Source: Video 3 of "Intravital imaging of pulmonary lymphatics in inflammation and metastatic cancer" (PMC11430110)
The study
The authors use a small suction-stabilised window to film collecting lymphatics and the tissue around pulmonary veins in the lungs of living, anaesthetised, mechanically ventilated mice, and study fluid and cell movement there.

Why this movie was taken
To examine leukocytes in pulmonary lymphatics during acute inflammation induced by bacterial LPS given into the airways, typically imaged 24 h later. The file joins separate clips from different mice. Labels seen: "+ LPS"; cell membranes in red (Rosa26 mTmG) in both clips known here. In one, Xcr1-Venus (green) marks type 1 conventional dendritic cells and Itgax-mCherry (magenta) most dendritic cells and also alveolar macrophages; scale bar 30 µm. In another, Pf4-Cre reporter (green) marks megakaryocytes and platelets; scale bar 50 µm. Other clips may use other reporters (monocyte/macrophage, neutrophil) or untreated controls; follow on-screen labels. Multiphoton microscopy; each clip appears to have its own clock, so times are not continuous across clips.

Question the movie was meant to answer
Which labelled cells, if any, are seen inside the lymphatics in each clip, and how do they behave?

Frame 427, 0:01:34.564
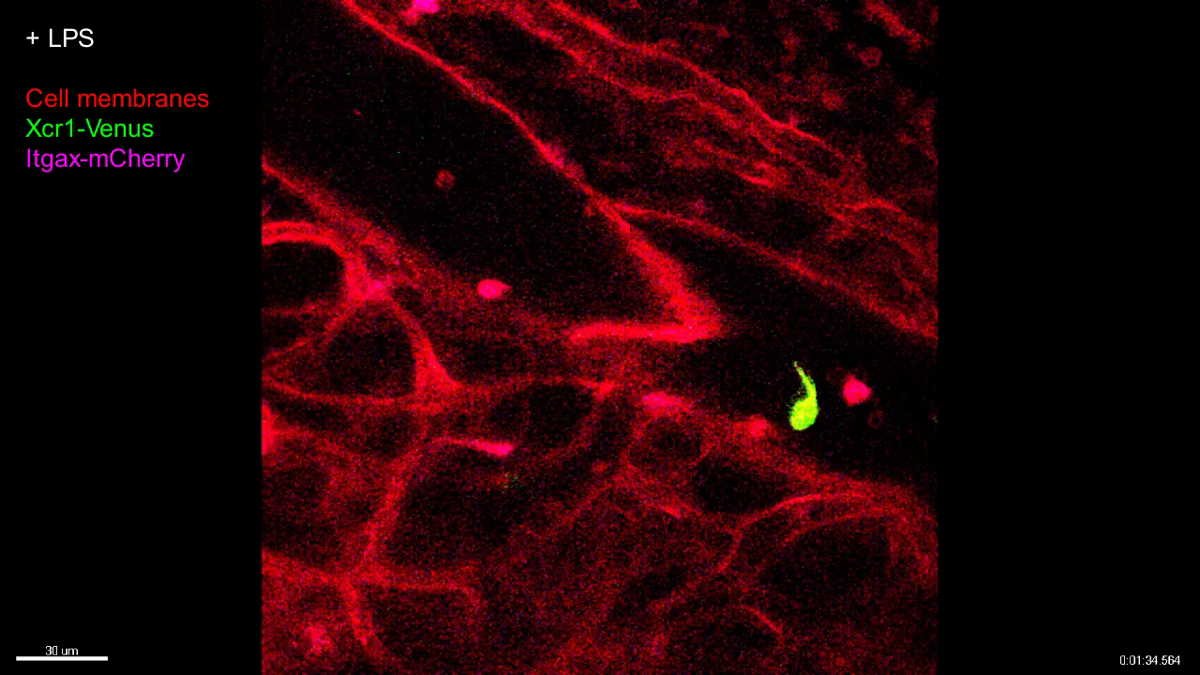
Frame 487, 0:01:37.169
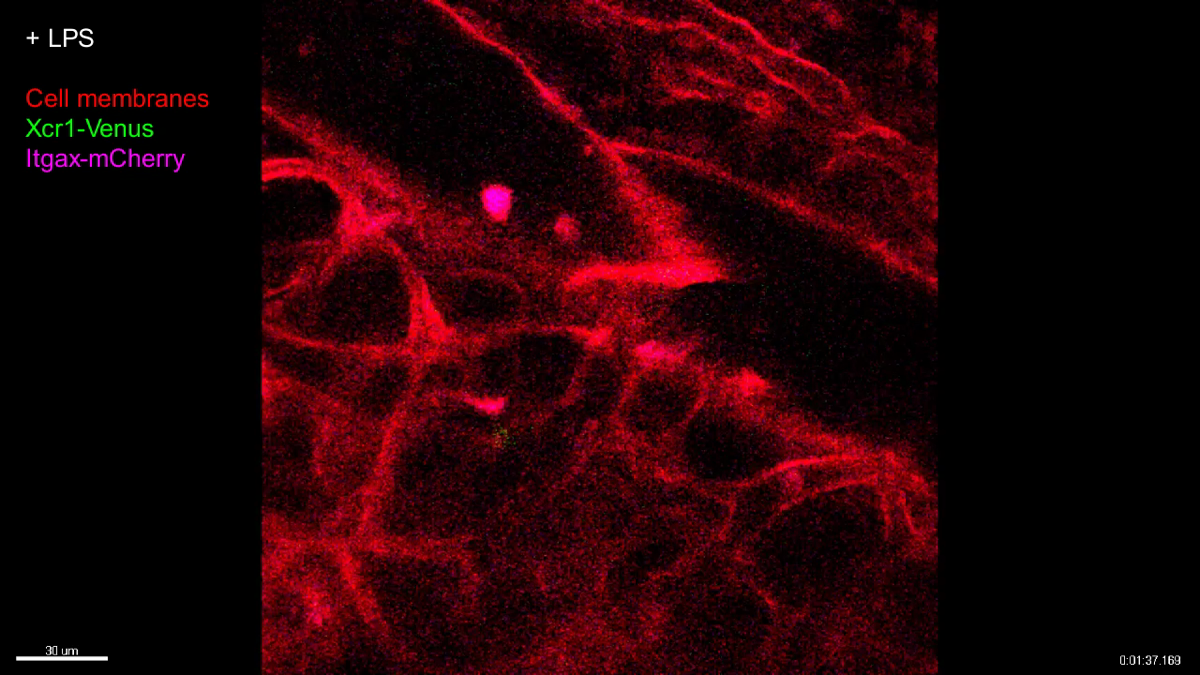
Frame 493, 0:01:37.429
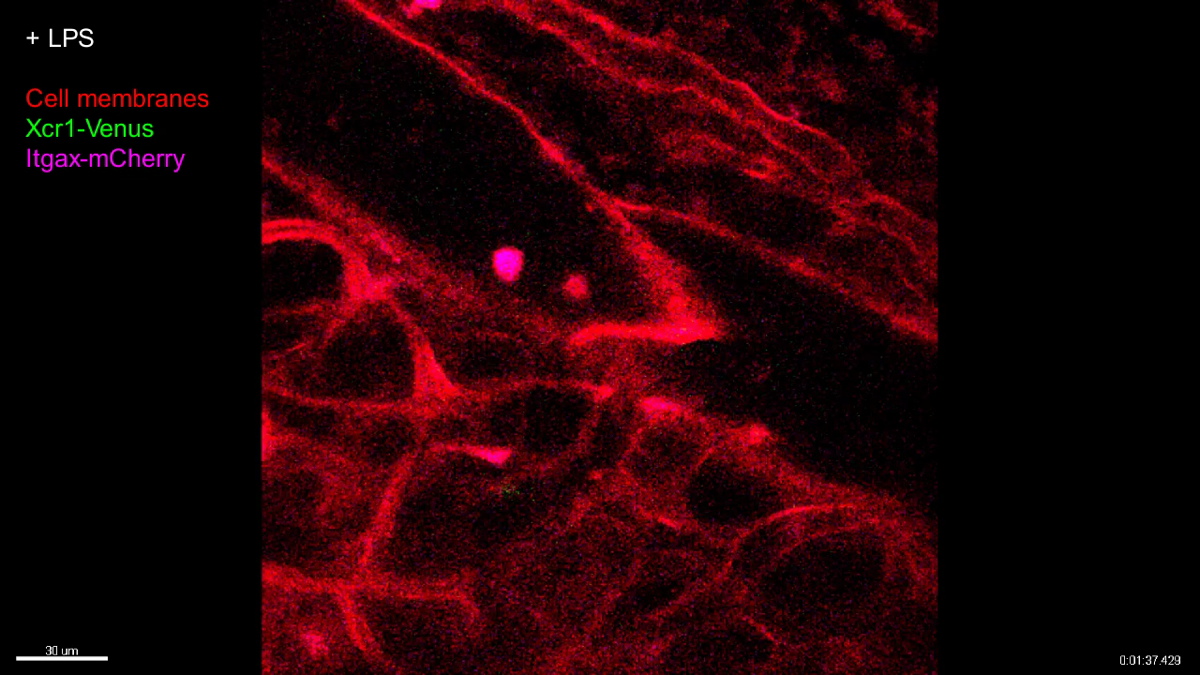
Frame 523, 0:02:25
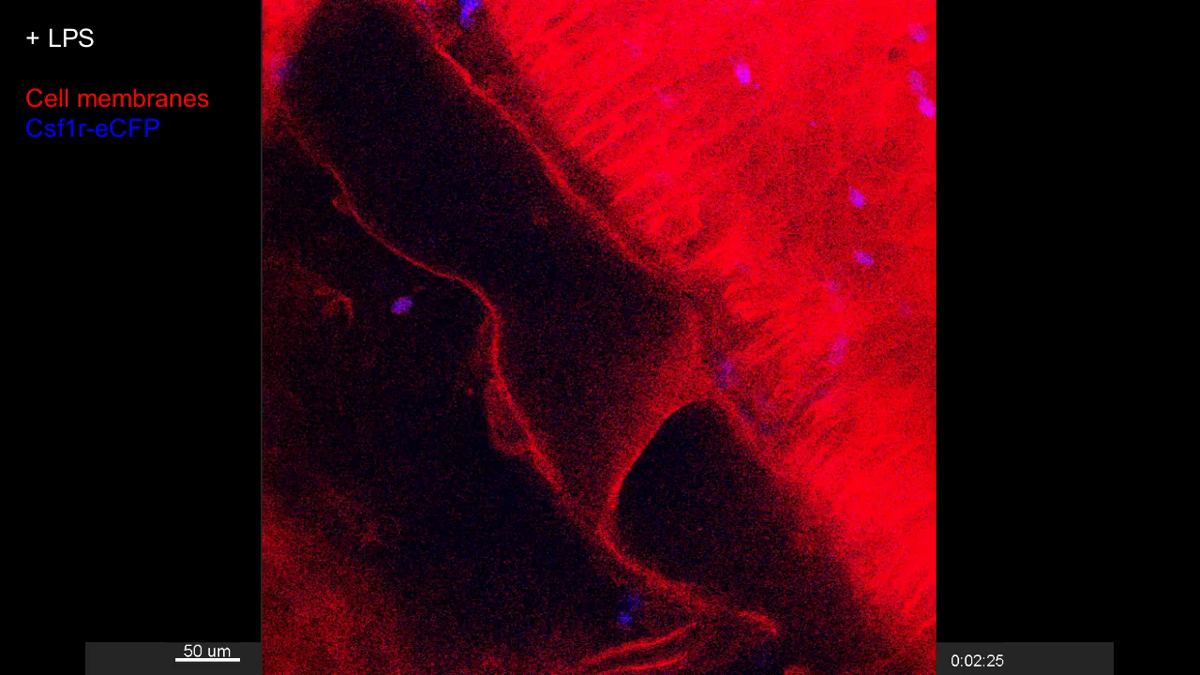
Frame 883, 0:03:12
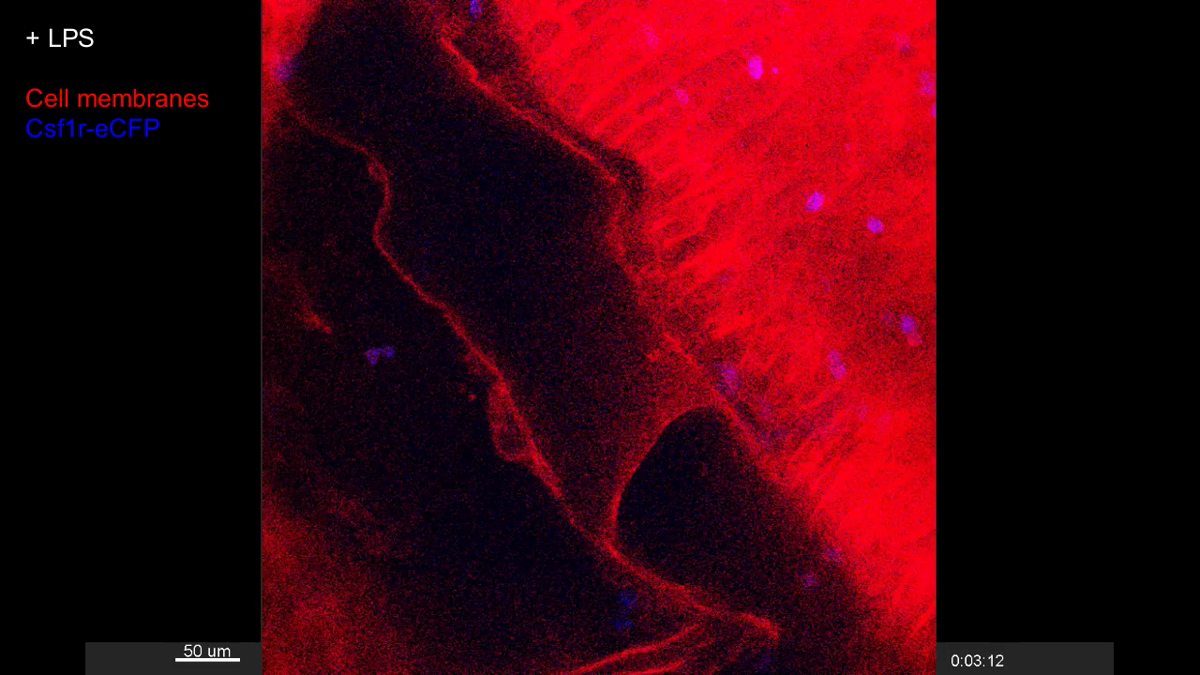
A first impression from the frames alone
A Csf1r⁺ cell creeps near the wall while others pass, then jumps to the valve. Frames show about 8 µm/s creep for roughly 9 s, then about 80 µm in about a second. Crawling is too slow for either phase. Intermittent tethering would explain it, but a gap between cell and wall is sometimes visible, so slow peripheral lymph is a real alternative. A second Csf1r⁺ cell later approached in a similar way, which makes chance less likely.

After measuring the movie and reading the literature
Immune cell lags near lymphatic wall, then leaves
In one inflamed mouse lung lymphatic, one labelled monocyte/macrophage drifted along near the wall several times slower than a cell that passed it and then left through the valve, an event the authors themselves circle as interaction with the vessel lining; contact with the wall is not visible.

In the LPS-inflamed lung, most leukocytes in collecting lymphatics ride the lymph, but a few linger. Does one Csf1r+ monocyte/macrophage truly lag behind the flow, or does it sit in slow lymph? The decisive test, unlabelled cells at the same depth, cannot be run: none was detected that close to the wall. The answer is therefore limited to one cell.

I corrected breathing distortion row by row and tracked lumen cells along the vessel. From 17 to 22 s the Csf1r cell did not advance, but a tailed reporter-negative cell was equally still and another hovered from 19.3 s: lymph had paused. When flow resumed, the tailed cell ran past at 35.5 µm/s while the Csf1r cell crept at 5.8 µm/s. Later it moved at 10.2 µm/s while another cell passed at roughly 80 µm/s, from three points. It then drifted from the wall line and left, about 50 µm in 1.3 s, reaching the valve by 33.7 s.

A parabolic profile predicts about half its overtakers' speed, and at least 0.2 with the wall placed 12 µm further in; the cell managed 0.13-0.16. Slow lymph in this plane fits poorly. But several measurements go against adhesion. The cell edge stays 10-17 µm from the visible wall. The cell arrived dim, from another depth, so its true distance from the lining is unknown. Three reporter-negative tracks also crept at 6-12 µm/s, 27-40 µm from the wall, one then speeding up, so creeping and leaving is not by itself evidence of contact. Cells swing with each breath in the paper's own traces (Fig. 2G), and frames here are 0.65 s apart. Tethering is favoured at about even odds; contact and mechanism are untested.

Nor is it special to Csf1r cells. A second one crept at 5.8 µm/s, partly while a cell hovered at the valve, and has no simultaneous comparison. One neutrophil in another clip slowed to roughly 12 µm/s with its centre about 6-9 µm from the wall. Frames viewed from three other movies showed no such event.

The finding is the authors' own: they circle this cell, report rolling and adhesion in Video 3, label an adhesive mono/mac in Fig. 3F and devote a journal video to it. Rolling in a skin collector at about 16 µm/s is in print; luminal crawling is some 100 times slower. What is added is one measured lag and a caution that wall contact is not visible.

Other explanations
1) Slow peripheral or out-of-plane lymph, no contact (about 35%). For: gap in nearly all frames; dim arrival; 3 reporter-negative cells creep too. Against: an overtaker about 17 µm further in goes 6 times faster, beyond the in-plane parabola even with the wall moved 12 µm. Not excluded, as depth is unknown.
2) Pulsed flow or valve closure alone (about 10%). For: all tracked cells stall before 22 s; cell 2's stall at 57-59 s coincides with a reporter-negative cell hovering near the valve; reporter-negative creep-then-go at 5.6-9.5 s. Against: cannot explain being overtaken at 22-27 s.
3) Breathing, raster or sampling artefact (about 5%). For: per-breath swings in Fig. 2G, frame 771 distorted. Against: the 5 s slopes of two cells in the same frames differ with non-overlapping intervals.
4) Crawling as motor: excluded; luminal neutrophil crawling is 4-6 µm per minute against 6-10 µm per second.
5) Csf1r-specific property: not supported; 2 near-wall cells, and reporter-negative cells and a neutrophil also slow.

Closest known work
Nearest: PMC11430110 (opened) and its journal version PMC11837973 (opened: 'Not all intralymphatic leukocytes flowed freely'; rolling and adhesion video): same event, same interpretation. Left as new: only a measured lag behind one or two simultaneous cells, and the visible gap. PMC8161367 (opened, review): T cell 'rolling' at about 16 µm/s in a dermal collector, and detachment into flow; same speed class, different cell and organ. PMC5347029 (opened): neutrophils crawling inside cremaster lymphatics at 4-6 µm/min, ICAM-1/MAC-1 dependent; luminal adhesion about 100 times slower. PMC6440485 (abstract only): dendritic and T cells arresting in skin lymphatic capillaries.

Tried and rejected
Frame repeats or splices: none. Counting 17-22 s as creep: rejected, neighbours stall too. Full flow profile: not possible, no reporter-negative cells at d<=20 µm. Simultaneous comparison for cell 2: not possible, as its early positions are too faint (1 usable detection). Mid-lumen Csf1r cell at 40-42 s (d about 71-76): two usable points, no speed claimed. Neutrophil tracker loses the cell in its first few frames and its last; only frames 1311-1471 used. Frame 761 gap (35 µm) ignored as the line probably met vein wall or drawn ellipse. Detections near the lower wall and leaflet are mostly wall residuals.

